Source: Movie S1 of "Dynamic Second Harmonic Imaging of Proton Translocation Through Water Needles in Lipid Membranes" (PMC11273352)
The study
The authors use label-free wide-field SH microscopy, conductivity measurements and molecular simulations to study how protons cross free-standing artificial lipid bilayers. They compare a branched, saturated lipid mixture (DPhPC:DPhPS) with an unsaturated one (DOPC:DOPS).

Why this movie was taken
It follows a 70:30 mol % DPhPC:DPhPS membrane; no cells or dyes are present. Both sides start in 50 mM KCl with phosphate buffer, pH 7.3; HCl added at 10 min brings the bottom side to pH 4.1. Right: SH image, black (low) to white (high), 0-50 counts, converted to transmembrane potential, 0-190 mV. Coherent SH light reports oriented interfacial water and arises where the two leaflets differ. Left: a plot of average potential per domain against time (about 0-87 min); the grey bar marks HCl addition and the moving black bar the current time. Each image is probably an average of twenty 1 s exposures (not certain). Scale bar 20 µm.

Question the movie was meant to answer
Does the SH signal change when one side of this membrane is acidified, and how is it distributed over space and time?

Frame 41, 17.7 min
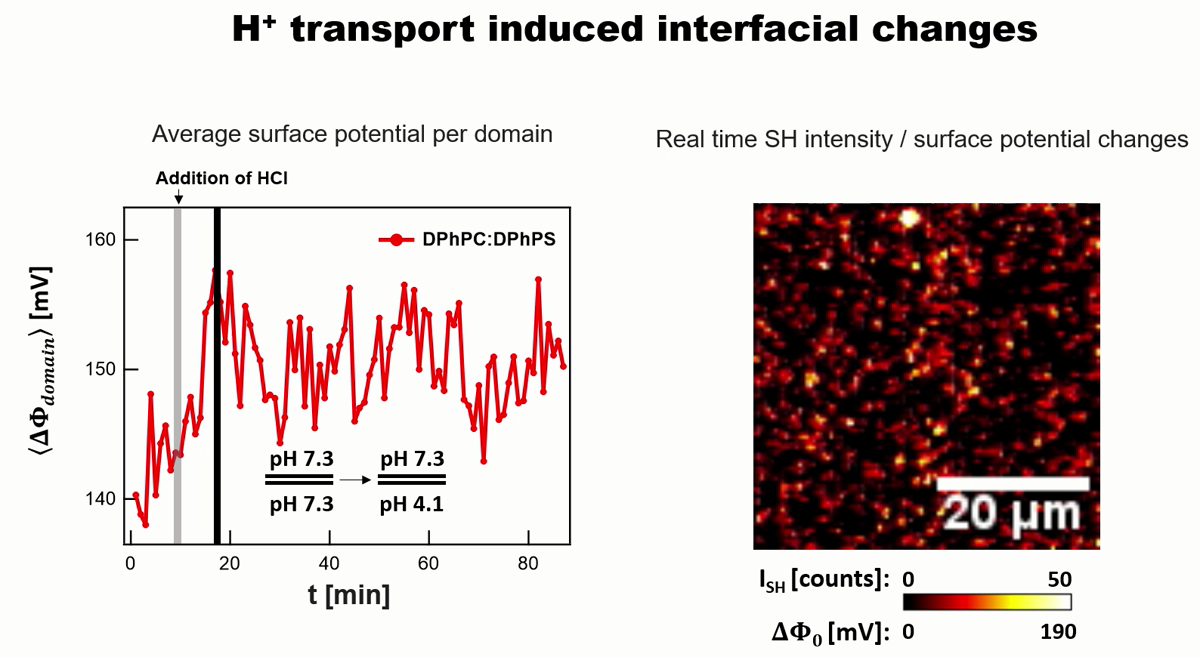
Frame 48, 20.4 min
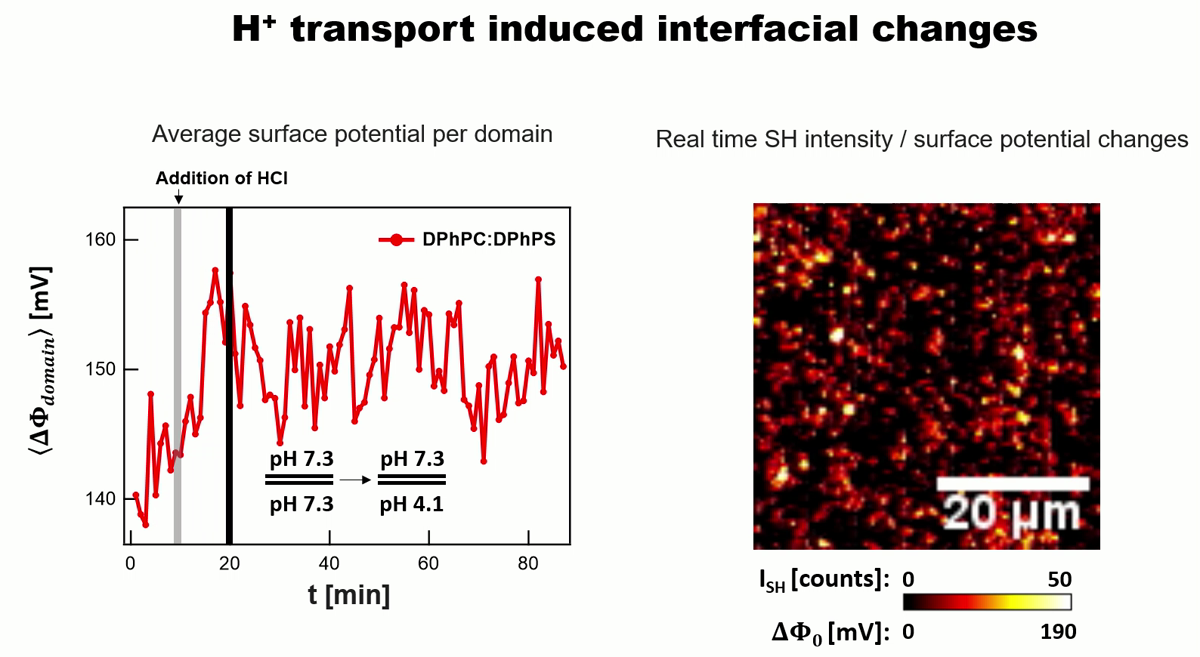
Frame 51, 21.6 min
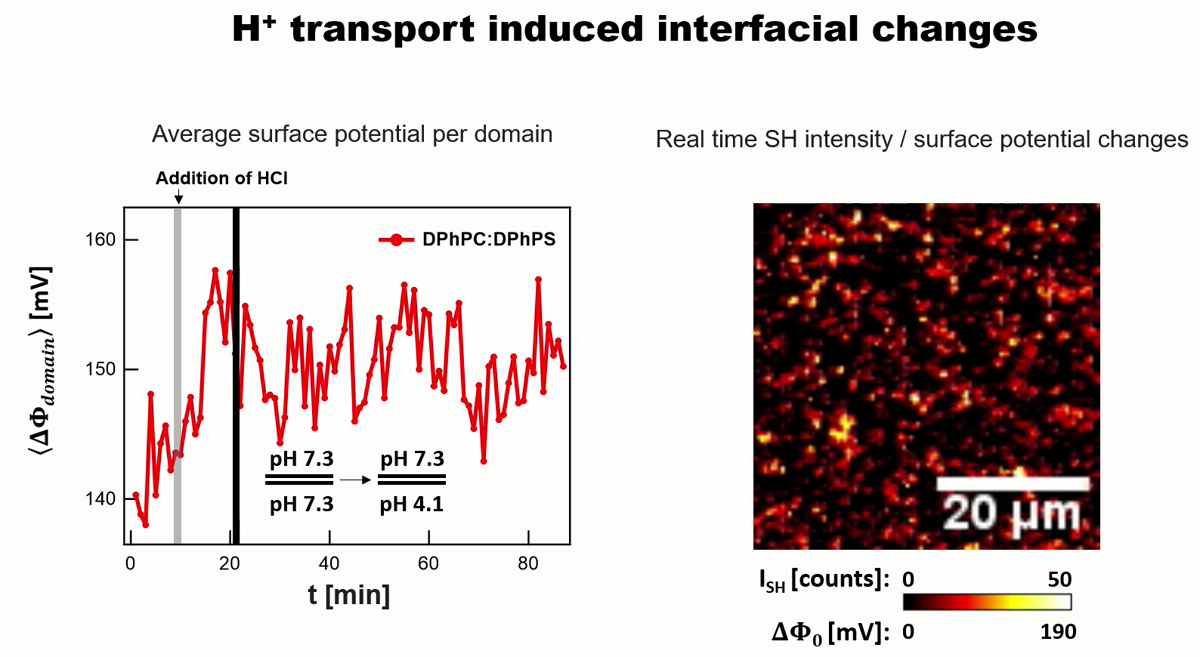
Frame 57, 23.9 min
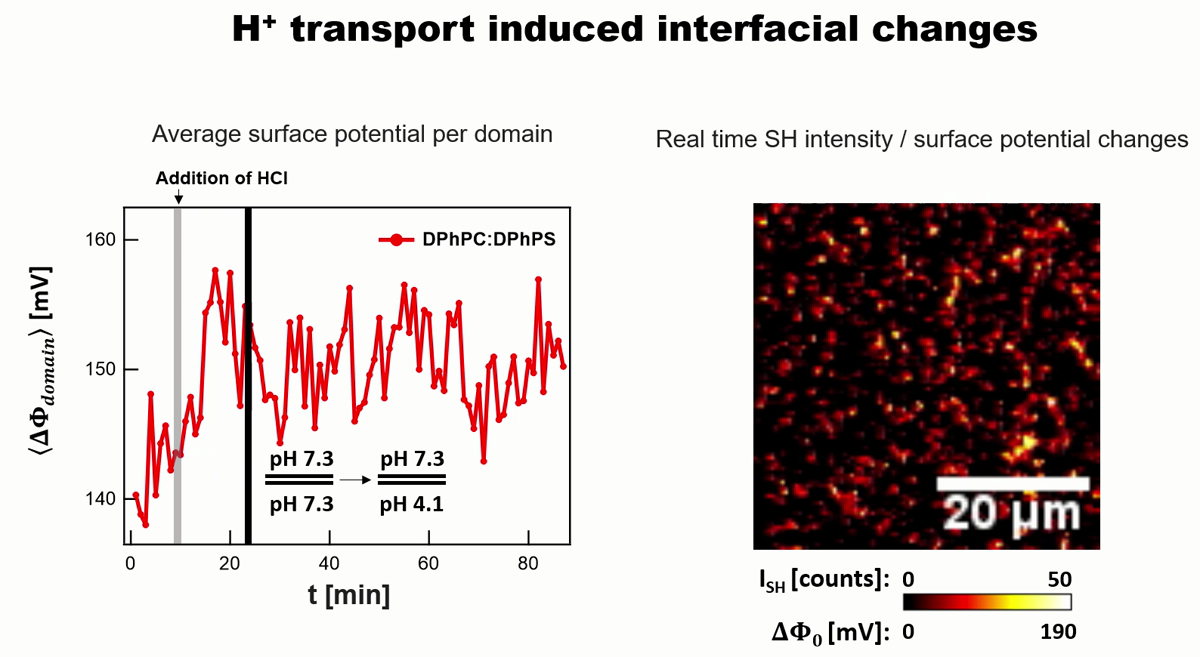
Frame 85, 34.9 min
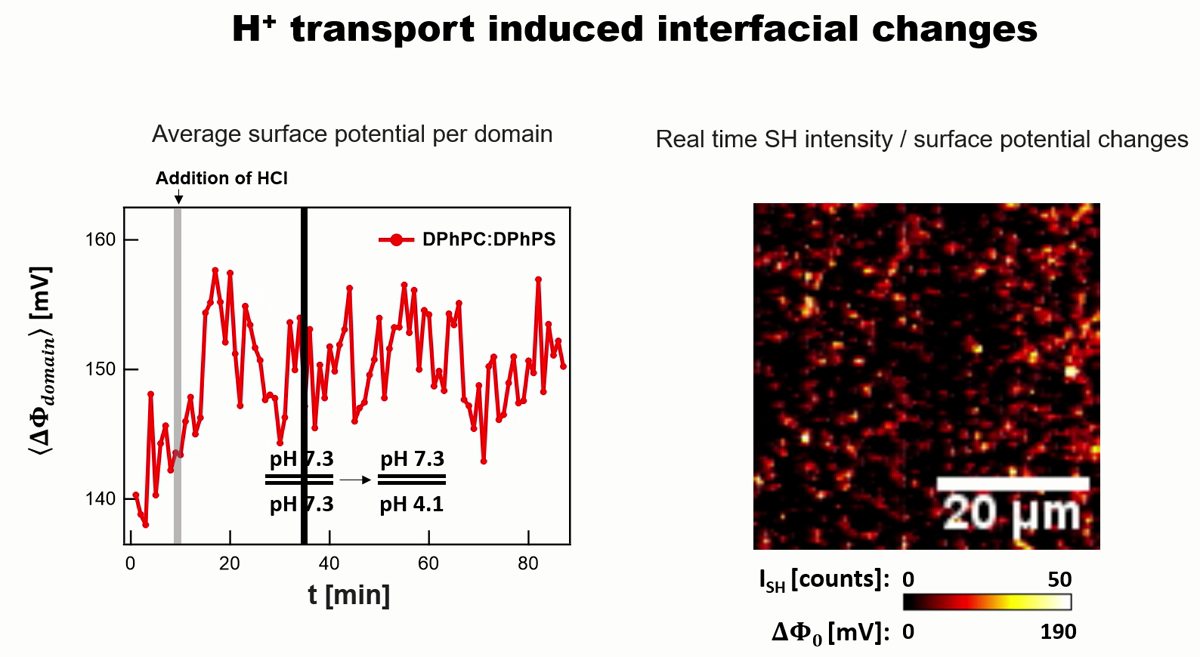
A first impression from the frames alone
Acid increases the number of unbalanced patches far more than the strength of each. Frames and earlier measurements: patches of oriented water cover 5-6% of the bilayer before HCl, up to 16% at 20.4 min and 9-14% for most of the time after, while brightness within patches rises only about 5%. Every part of the field gains. Simple one-sided loss of PS charge would be expected to add a uniform offset between leaflets. Inference: either acid raises the probability that a spot is locally unbalanced (one-sided PS protonation in fluctuating clusters), or a faint even lift pushes weak fluctuations and noise over the visible threshold. In the second case the 'domains' would be largely a readout of a uniform field. The two readings give different pictures of how acid acts on the membrane.

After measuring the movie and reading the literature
Acid enlarges the bright area on membranes
After acid is added to one side of a lipid membrane, the bright area grows by about 80% while brightness inside the patches seems almost fixed, but a fixed cutoff would give that contrast whether events became stronger or more frequent, and the paper already plots more patches with acid.

The decisive test, counting events in raw one-second exposures, cannot be run from this movie. Each image is an average of 20 s, and the patches flicker faster than 1 s, so stronger events and more frequent events look much alike.

The membrane starts with the same solution on both sides, so light from its two water layers should cancel. Bright patches mark places where the leaflets are briefly unequal. After acid reaches one side, the area above 10 counts rises 1.8-fold at 15-25 min and stays above the earlier range in 159 of 164 frames. All 14 usable parts of the field gain. In the one other movie, DOPC:DOPS, the area rises 1.79-fold and returns to its start.

The reader's stated contrast, many more patches of almost the same strength, is only partly right. Area does outrun in-patch brightness in 164 of 164 frames. But patch number rises only 1.17-fold; patches mainly get larger. The number of local maxima stays the same while their median height rises 1.41-fold. At a lower cutoff patch number even falls, because patches merge.

Brightness above a fixed cutoff is a weak measure of strength, because new dim pixels pull the average down. I built rival post-acid images from real pre-acid frames. Multiplying them by 1.4 gives the large area gain with only a 3.7% in-patch rise, against 2.9% observed. Summing in 40% of the patches of another frame does so too, and fits as well or better overall: error 0.039 against 0.053, and far better when the brightest pixels are included. Gain overshoots those pixels and the overall spread, although uneven colour inversion may contribute. Summed events slightly lose local maxima. An even additive lift, separate new patches and a coherent uniform offset all fit worse; the last test is crude. So the contrast does not decide the matter, but a rise in event rate probably contributes.

The paper's one-second frames go further. Fig 1E shows a fitted peak rising from about 95 to 123 domains while the mean moves from 125 to 134 mV, and the text says protons generate new domains and shift the distribution upward. Fig S7 gives DOPC:DOPS a smaller count rise, about 14%, with a 9% potential rise, so count does not clearly outrun strength there. Detection uses camera noise as a threshold.

Seen: more bright area after acid, in one membrane of each lipid. Inferred by the authors and untested here: protonation of PS headgroups on one leaflet. A salt control argues against ionic strength. The extra patches are already in the source paper; what remains is a coverage time course and a caution about fixed cutoffs.

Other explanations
1. Pure strength gain: fits most measures, fails the bright tail and spread; sole cause about 15%.
2. More overlapping brief events (the reader's first reading, in modified form): best overall fit in both movies; contributes about 65%. The margin is small without the tail.
3. New well-separated sites at fixed strength (union model): patch size x1.13-1.19 vs x1.56, patches x1.45-1.51 vs x1.18, maxima x1.11-1.14 vs x1.00; error 0.144-0.150. About 5%.
4. Even additive lift plus cutoff (the reader's second reading): lowers in-patch mean to x0.96-0.97, spread x1.00 vs x1.26; error 0.19-0.26 main, 0.14-0.20 DOPC. About 3%.
5. Coherent uniform offset in amplitude with random patch sign, now tested: best error 0.110 main and 0.114 DOPC; loses maxima (x0.82-0.92) and misfits size. My random sign per patch puts artificial edges between patches, so it is disfavoured, not excluded. About 10%.
6. Laser or focus change: both membranes step up soon after HCl (about 14-16 min), DOPC:DOPS returns to baseline, spatial correlation barely changes, and 1 mM added KCl changes little. No power record. About 5%.

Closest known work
PMC11273352 (source, opened) is nearest: same result in Fig 1E and text, from 1 s frames at two times. Left as new: only the time course of coverage and the warning about the cutoff.
PMC9814626 (opened, passages): number and relative intensity of SH domains both vary with divalent ion, Ca>Ba>Mg; ions instead of protons.
PMC13507475 (opened, passages): water domains about 1.14 µm, fast component below 1 s, noise about 10 counts; the passages read have no acid step. That noise figure equals my main cutoff, though for a different exposure.
PMC9989880 (opened, passages): one-sided Ca2+ switches on SH in vesicles, with spatially varying decay; other ion and geometry.

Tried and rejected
Could not be run: the decisive test on raw 1 s frames, and a no-acid movie. First script ran out of memory. First colour inversion left gaps and, in the second movie, the crop ran past the image; replaced. My first reading, that a plain gain is the best description, was weakened by the fuller comparison: summed events fit as well or better. Additive lift, separate sites and coherent offset fit worse. A persistent spatial pattern is weak (frame correlation 0.09 falling to 0.02).

